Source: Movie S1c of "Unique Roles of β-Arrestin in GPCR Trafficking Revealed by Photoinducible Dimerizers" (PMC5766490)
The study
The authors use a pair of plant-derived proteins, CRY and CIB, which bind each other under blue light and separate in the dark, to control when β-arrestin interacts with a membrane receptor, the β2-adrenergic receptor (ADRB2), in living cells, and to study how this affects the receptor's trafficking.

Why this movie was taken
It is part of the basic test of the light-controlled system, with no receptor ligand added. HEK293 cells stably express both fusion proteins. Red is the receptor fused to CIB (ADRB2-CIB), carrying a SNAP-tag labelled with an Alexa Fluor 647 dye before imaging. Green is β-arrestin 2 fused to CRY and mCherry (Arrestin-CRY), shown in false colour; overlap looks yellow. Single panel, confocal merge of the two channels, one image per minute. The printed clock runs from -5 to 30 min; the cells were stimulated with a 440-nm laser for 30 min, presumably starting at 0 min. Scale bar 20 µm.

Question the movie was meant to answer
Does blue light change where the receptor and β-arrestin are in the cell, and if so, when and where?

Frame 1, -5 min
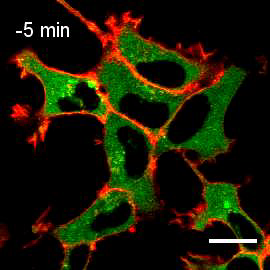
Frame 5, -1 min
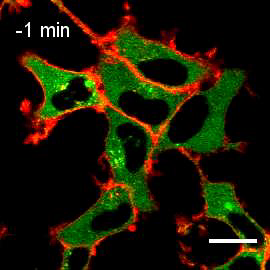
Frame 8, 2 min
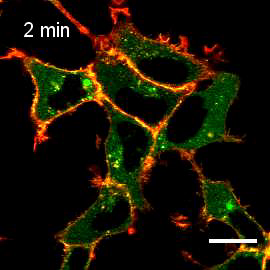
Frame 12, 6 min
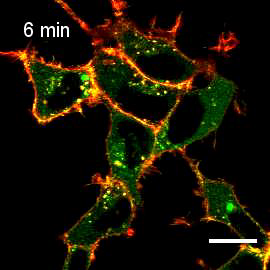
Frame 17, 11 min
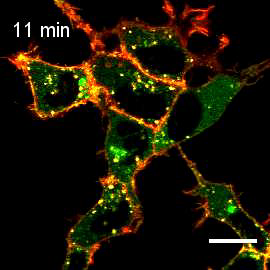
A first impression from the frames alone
Early arrestin spots with little visible receptor may reveal an unlabelled pool of ADRB2-CIB inside the cell. Frames: when the cytosol clears at 1-3 min, some arrestin-rich speckles remain or emerge inside before matching receptor spots are obvious. Many lie where mixed spots later gather. Known: an impermeant SNAP dye labels only receptor at the surface at the time of labelling, so newly made or already internal ADRB2-CIB would be invisible in the receptor channel but could still bind CRY. Inference: some arrestin-only spots could be arrestin captured on Golgi, secretory or recycling membranes. If so, the light also sequesters arrestin on hidden internal receptor, and co-localization underestimates binding. CRY clusters are the main alternative.

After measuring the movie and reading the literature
Early arrestin spots often lack visible labelled receptor
In the first minutes of blue light many arrestin spots inside the cells show little dyed receptor, but similar numbers were there before the light and mainly became easier to see as the surrounding arrestin drained away; a hidden undyed receptor pool was not tested.

The tests that would settle this claim cannot be run here: no total-receptor label, no Golgi marker, and no early movie of cells without CIB. The test I could run went against it. In arrestin spots lacking receptor signal, excess arrestin did not rise significantly with light in 0 of 6 cells becoming positive, and it fell slightly in the right-hand cell.

The first reader noticed arrestin speckles before matching receptor spots and asked whether arrestin was binding receptor the surface dye had missed. The red-poor spots are real. In the separate-channel movies of this field, 15 of 32, 17 of 36 and 11 of 27 spots had essentially no receptor at 1, 2 and 3 min. Receptor was far below what arrestin-rich plasma membrane predicts, 8-15 grey levels against 72-116. A second field agrees, with 59 of 98 spots at 1 min. The measure sees receptor when present: green-red correlation climbs from 0.04 to 0.62. It is 0.24 by 1 min, so some early spots do carry dyed receptor.

But the spots are mostly not new. Red-negative counts were 13-19 per frame before light and 11-20 after, and 52 of 77 at 0 min in the second field. There, 74% of the red-negative spots at 1 min already had an arrestin excess at the same place, against 44% at random. What changes is the cytosol, which drops by about 40% within 2-3 min, so old structures stand out. Co-location with later mixed spots is absent in the main field and weak in the second.

Some evidence favours a light-dependent part. In the second field red-poor excess was 96 at 0 min, 105-111 in light and 72 later in the dark. The first value is a single frame. Under dynamin block, Figure 2b still shows internal arrestin puncta with little receptor, although some are bright before light. The dye was a surface SNAP dye washed out before imaging, and internal SNAP-beta2AR missed by surface labelling is known (PMC8163392). CRY clustering alone is unlikely, given the paper's no-CIB control and CRY2 work.

My judgement (inference) is uncovering of existing arrestin structures, with at most a modest captured part. Cause and identity are untested. The paper counts spots in the receptor channel and plots cytosolic clearing and whole-image colocalization; it does not discuss red-poor spots. This is a caution about surface-dye colocalization, not a finding of a hidden pool.

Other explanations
1. Arrestin captured on undyed internal ADRB2-CIB: about 15% as main cause, 25% that it contributes. Needed tests that cannot be run here: total-receptor label, Golgi marker, early no-CIB movie. For: surface dye added 30 min then washed; red far below membrane stoichiometry; S2 fall in the dark; with Dyngo4a, internal arrestin puncta with weak or no red remain at 15-30 min. Against: 0 of 6 S1 cells show a red-gated rise, spots precede light, and some perinuclear arrestin in the Dyngo4a field is bright at 0 min.
2. Dyed receptor present but too faint: about 15% as main cause, surely true of some; correlation is 0.24 at 1 min in S1 and median red at S2 spots is 7 against 4 background.
3. CRY self-clusters without CIB: under 5%. The paper reports no light change without receptor CIB (stills at 0 and 30 min only); cytosolic wild-type CRY2 did not cluster visibly in another study, though it clustered on ER-anchored CIB1.
4. Membrane folds out of plane: minor; spots sit a median 5-7 px from lateral membrane and dyed receptor should appear there.

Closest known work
Nearest: PMC8163392 (opened, passages): surface block plus permeable SNAP dye reveals intracellular receptor, including HA-SNAP-beta2AR in HEK293T. Same: a surface dye misses internal SNAP-receptor. Differs, and left as new: whether light-driven arrestin binds that pool, which is not shown here.
PMC5601944 (opened, passages): CRY2 is recruited to ER-anchored CIB1 within one pulse and then clusters. Same: any CIB-bearing membrane can capture CRY2. Differs: no receptor.
PMC7749148 (opened, passages): internal CXCR4 is modified with beta-arrestin-1 needed. Differs: ligand signalling, no direct capture.
PMC3931630 (abstract only, not opened): mCherry released from a lysosomal fusion.
No paper found in my searches reports optogenetic arrestin on an undyed internal GPCR pool.

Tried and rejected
First spot count was dominated by nuclear edges, replaced by local-median excess in cytoplasm; a check failed on a mask bug. Fixed patches hit nuclei, moving cells or red-contaminated areas and were dropped. The left-cell rise from three frames was withdrawn after the six-cell check. Spot persistence is above chance but low in S1 (0.22 vs 0.04 at frame 7), so single spots could not be tracked. S3a/b not opened: they image mCherry-Mdm2, not arrestin.

